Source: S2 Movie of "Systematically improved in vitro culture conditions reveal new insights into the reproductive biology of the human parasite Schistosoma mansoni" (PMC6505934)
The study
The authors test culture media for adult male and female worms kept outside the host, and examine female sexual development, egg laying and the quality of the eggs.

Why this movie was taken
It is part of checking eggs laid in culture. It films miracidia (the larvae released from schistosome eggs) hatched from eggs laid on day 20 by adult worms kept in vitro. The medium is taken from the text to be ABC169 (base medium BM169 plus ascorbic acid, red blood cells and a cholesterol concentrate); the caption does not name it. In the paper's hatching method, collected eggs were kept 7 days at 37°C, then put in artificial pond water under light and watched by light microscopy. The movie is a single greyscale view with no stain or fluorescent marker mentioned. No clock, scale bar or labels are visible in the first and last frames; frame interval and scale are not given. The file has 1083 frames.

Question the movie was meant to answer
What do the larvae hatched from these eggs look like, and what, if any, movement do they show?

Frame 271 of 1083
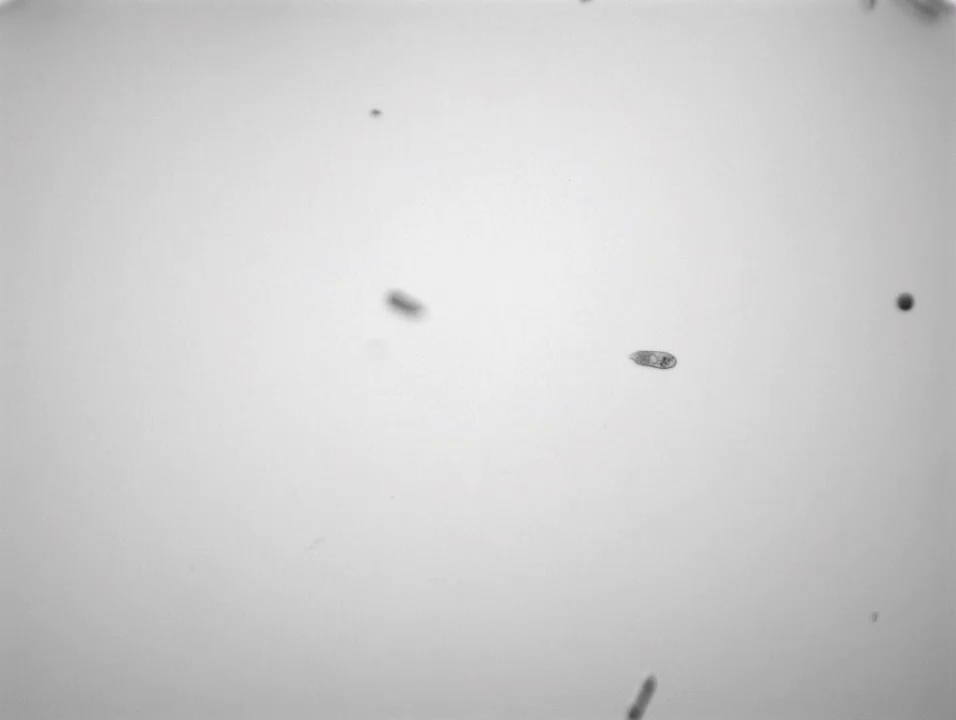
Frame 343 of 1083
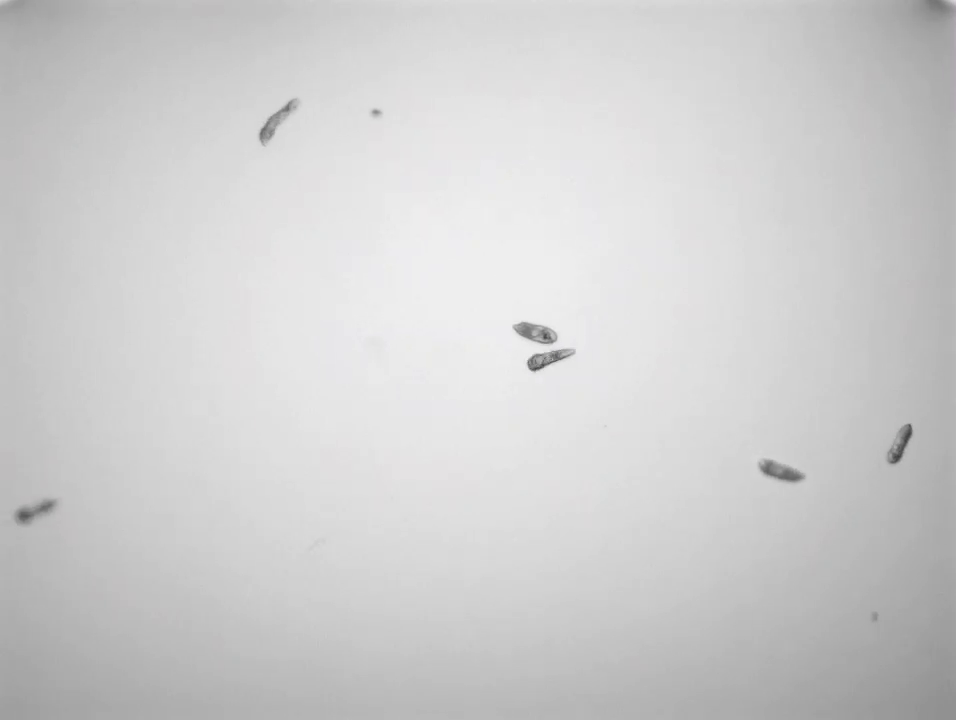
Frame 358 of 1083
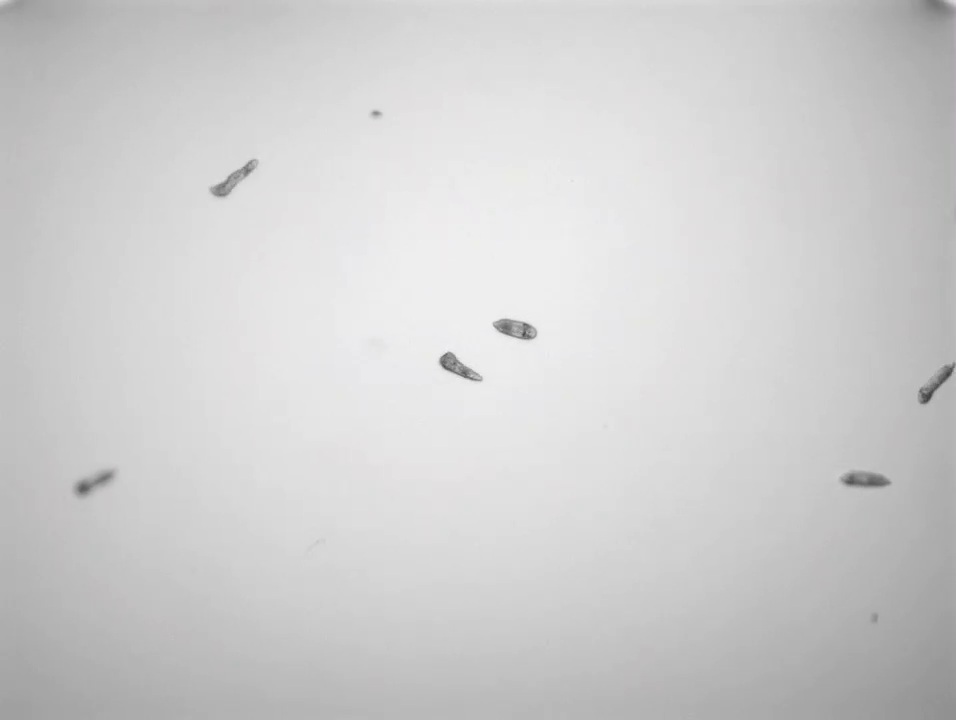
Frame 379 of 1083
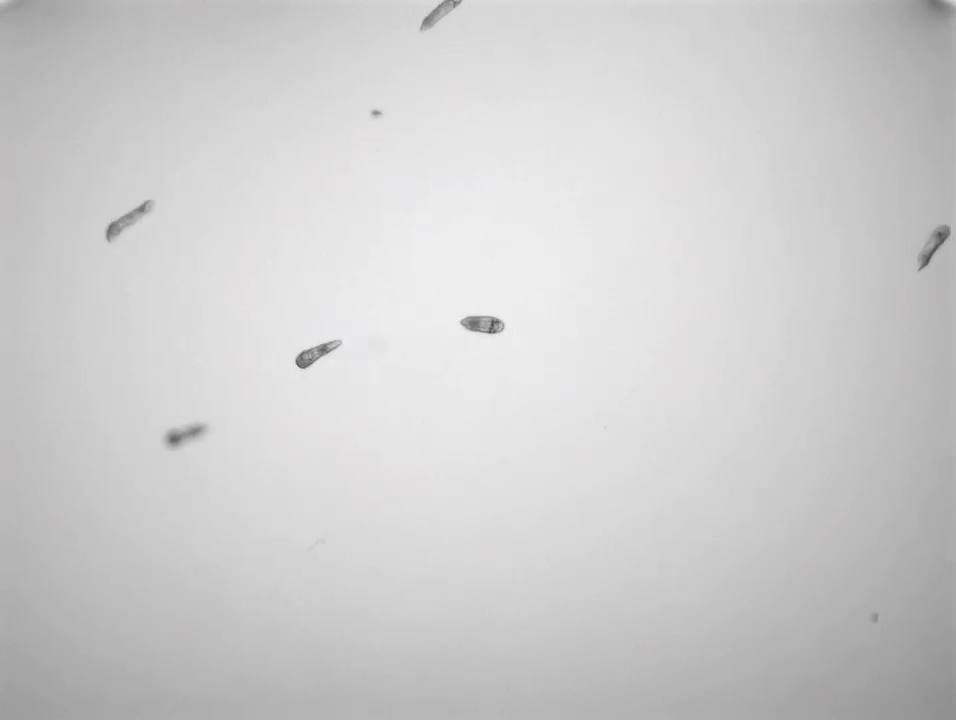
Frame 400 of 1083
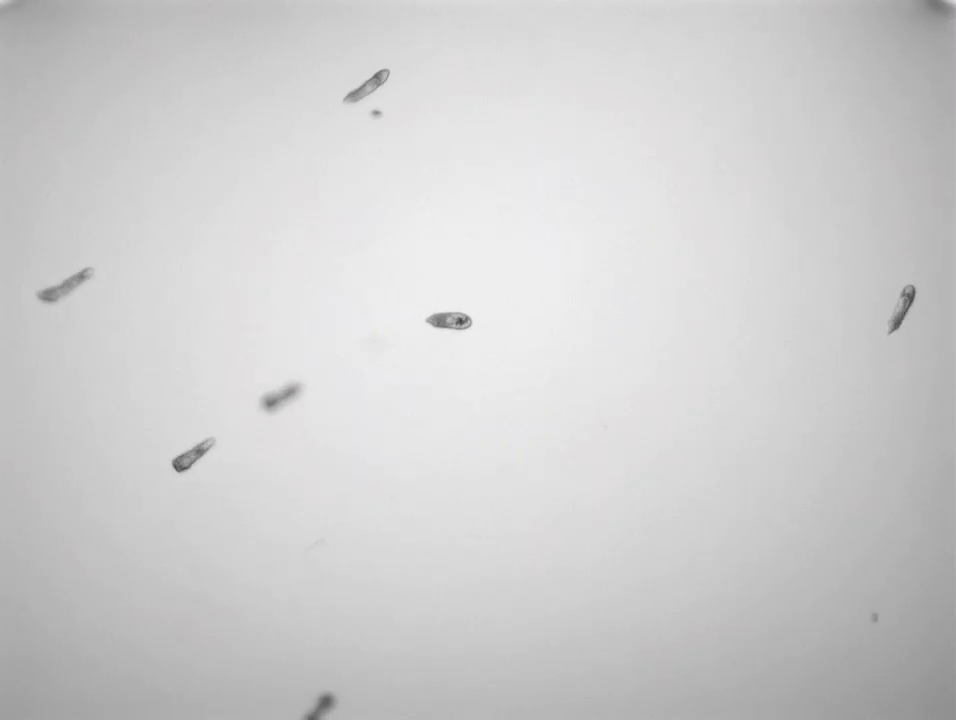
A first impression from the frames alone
Bow and S-shaped outlines alternate, hinting at a corkscrew body posture rather than a flat bend. Seen: the gliding larva passes through bowed, wavy and straighter outlines, repeating about every 36 frames in step with swings of its heading (for example bowed near 340 and 379, wavy near 358 and 400). The later upper-left larva takes the same S-shape twice about 36 frames apart. Geometry: a body with a rigid flat C-bend that spins should look bowed, straight, then bowed the other way, and should not become S-shaped. An S between bows needs a non-planar, helical posture or an active muscular wave. Inference: if the posture is lasting and chiral, body-wall muscle tone could set the size of the swimming helix while cilia supply thrust and spin. The notes offer a carried bend but do not use the S-shape to separate these cases.

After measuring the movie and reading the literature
A swimming schistosome larva with a three-dimensional bend
In 2 passes across the field, possibly by the same animal, a swimming blood-fluke larva shows a body whose front bends out of the plane of the rest, in a pattern that repeats every 35-38 movie frames; what holds or moves the bend was not tested.

Two tests that the corkscrew idea needs were not done. A rigid 3D body was not fitted against a travelling muscular wave, and a single view with no drug treatment cannot show muscle control. What follows is limited to 2 of 27 traced passes, possibly one animal.

A schistosome miracidium swims with a coat of cilia and turns about its long axis. If it is straight, or bent in one plane, all parts of the outline must bend and straighten together as it turns. The first reader saw bows and S-shapes alternate and argued that a flat bend could not do this. A flat S with one stronger end would also look bowed, so what matters is timing along the body.

The named larva repeats the same shapes for just over three cycles of about 38 frames, and a later pass does so at about 35 frames. Its rear and middle bend in opposite directions together, a flat S. The front is out of step by 68 degrees in the first pass and 92 in the second, with the same sign in 4 of 4 whole cycles. Flat bodies rendered with tilt, blur and noise failed to do this in 8 of 8 runs. The sign held in 24 of 24 refits, although bend sizes did not. A long straight larva bends by only 1-4 degrees.

So the outline is not that of a turning flat bend. A held posture is favoured over an active wave because the bends recur over three cycles and do not pass smoothly from rear to middle. Focus changes loosely agree with spin, but they are noisy, mismatch front to rear in the first pass, and differ in three other larvae. Those three, with much smaller bends, also show offsets of the opposite sign, so no shared handedness can be claimed.

The bend is probably not the motor. The larva advances about three body lengths per turn, more than its own shape could give as a screw, and one straight larva is as fast. That cilia supply the thrust is inferred. That posture sets the swimming helix is unsupported: larvae with small bends swing sideways about as much.

The source paper's text, Fig 2 and S3 Fig do not report posture or spin. The nearest paper that I opened describes sea anemone larvae whose muscles change shape while cilia drive them; chiral shape in trypanosomes I know only from an abstract. What is left as new is one recurring non-planar bend in a miracidium: real, small and so far descriptive. Two orthogonal views, with and without a muscle relaxant, would settle it.

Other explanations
(1) Active muscular bending wave or head sweep locked to the spin, about 25%. Not fitted or rendered, and one view of a turning rigid helix looks like a wave. For: residual bend scatter 4-7 deg, step-like S curve, outline length varying from 53 to 64 px in track 9. Against: rear and middle are in near-exact antiphase, and bends repeat over 3 cycles. (2) Rigid flat bend with tilt and blur, about 5%: fails in 8 of 8 renderings. (3) Midline artefact from the thick, hooked front end or defocus, about 5%: offset sign survives 24 of 24 fits, but front-bend size ranges 9-22 deg and rear 3-16 deg. An asymmetric front end would itself be a non-planar shape. (4) Body screw as the main drive: unlikely, advance per turn is about three body lengths.

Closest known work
Nearest opened: PMC13499137, Nematostella larvae swim by cilia while nerves and muscles change body shape, tied to swimming mode; it measures length-to-width ratio. Left as new here: a non-planar bend in a miracidium that recurs with the same phase over 3 turns. Nearest in the same species, opened: PMC6358113, S. mansoni miracidia extend, contract and rotate about the front end near snail mucus; not a bend held during free swimming. Opened: PMC3040701, miracidia swim at 2.17-2.38 mm/s, passages read do not treat shape. Not opened, abstract only: PMC5308837, chiral cell shape and directional swimming in trypanosomes, the closest idea; PMC6417731, starfish larvae redirect ciliary swimming with muscles; PMC7369018, bird schistosome miracidia. Word searches without relevant match: PMC12393456, PMC13026224, PMC12648805. Older non-open miracidium papers could not be searched.

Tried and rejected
Whole-midline bow/S loop as the sole test: weak in track 9 cycles 2-3 (0.06, 0.09), and the first 3D rendering gave the opposite sign of bow/S lag (+18 to +25 deg against -22 and -38). The midline has a large fourth-order term, so I moved to local bends; this choice was made after seeing the data. The later 3D rendering reproduces the offset sign but not all sizes (front 27-28 deg against 19-20; rear phase 147-164 against about 180). Sharpness as a handedness test: mixed signs. Outline length as a rigidity test: too noisy. Track 11 as a second case: nearly flat. Bend size as cause of path width: not supported. A shared handedness across larvae: not supported.

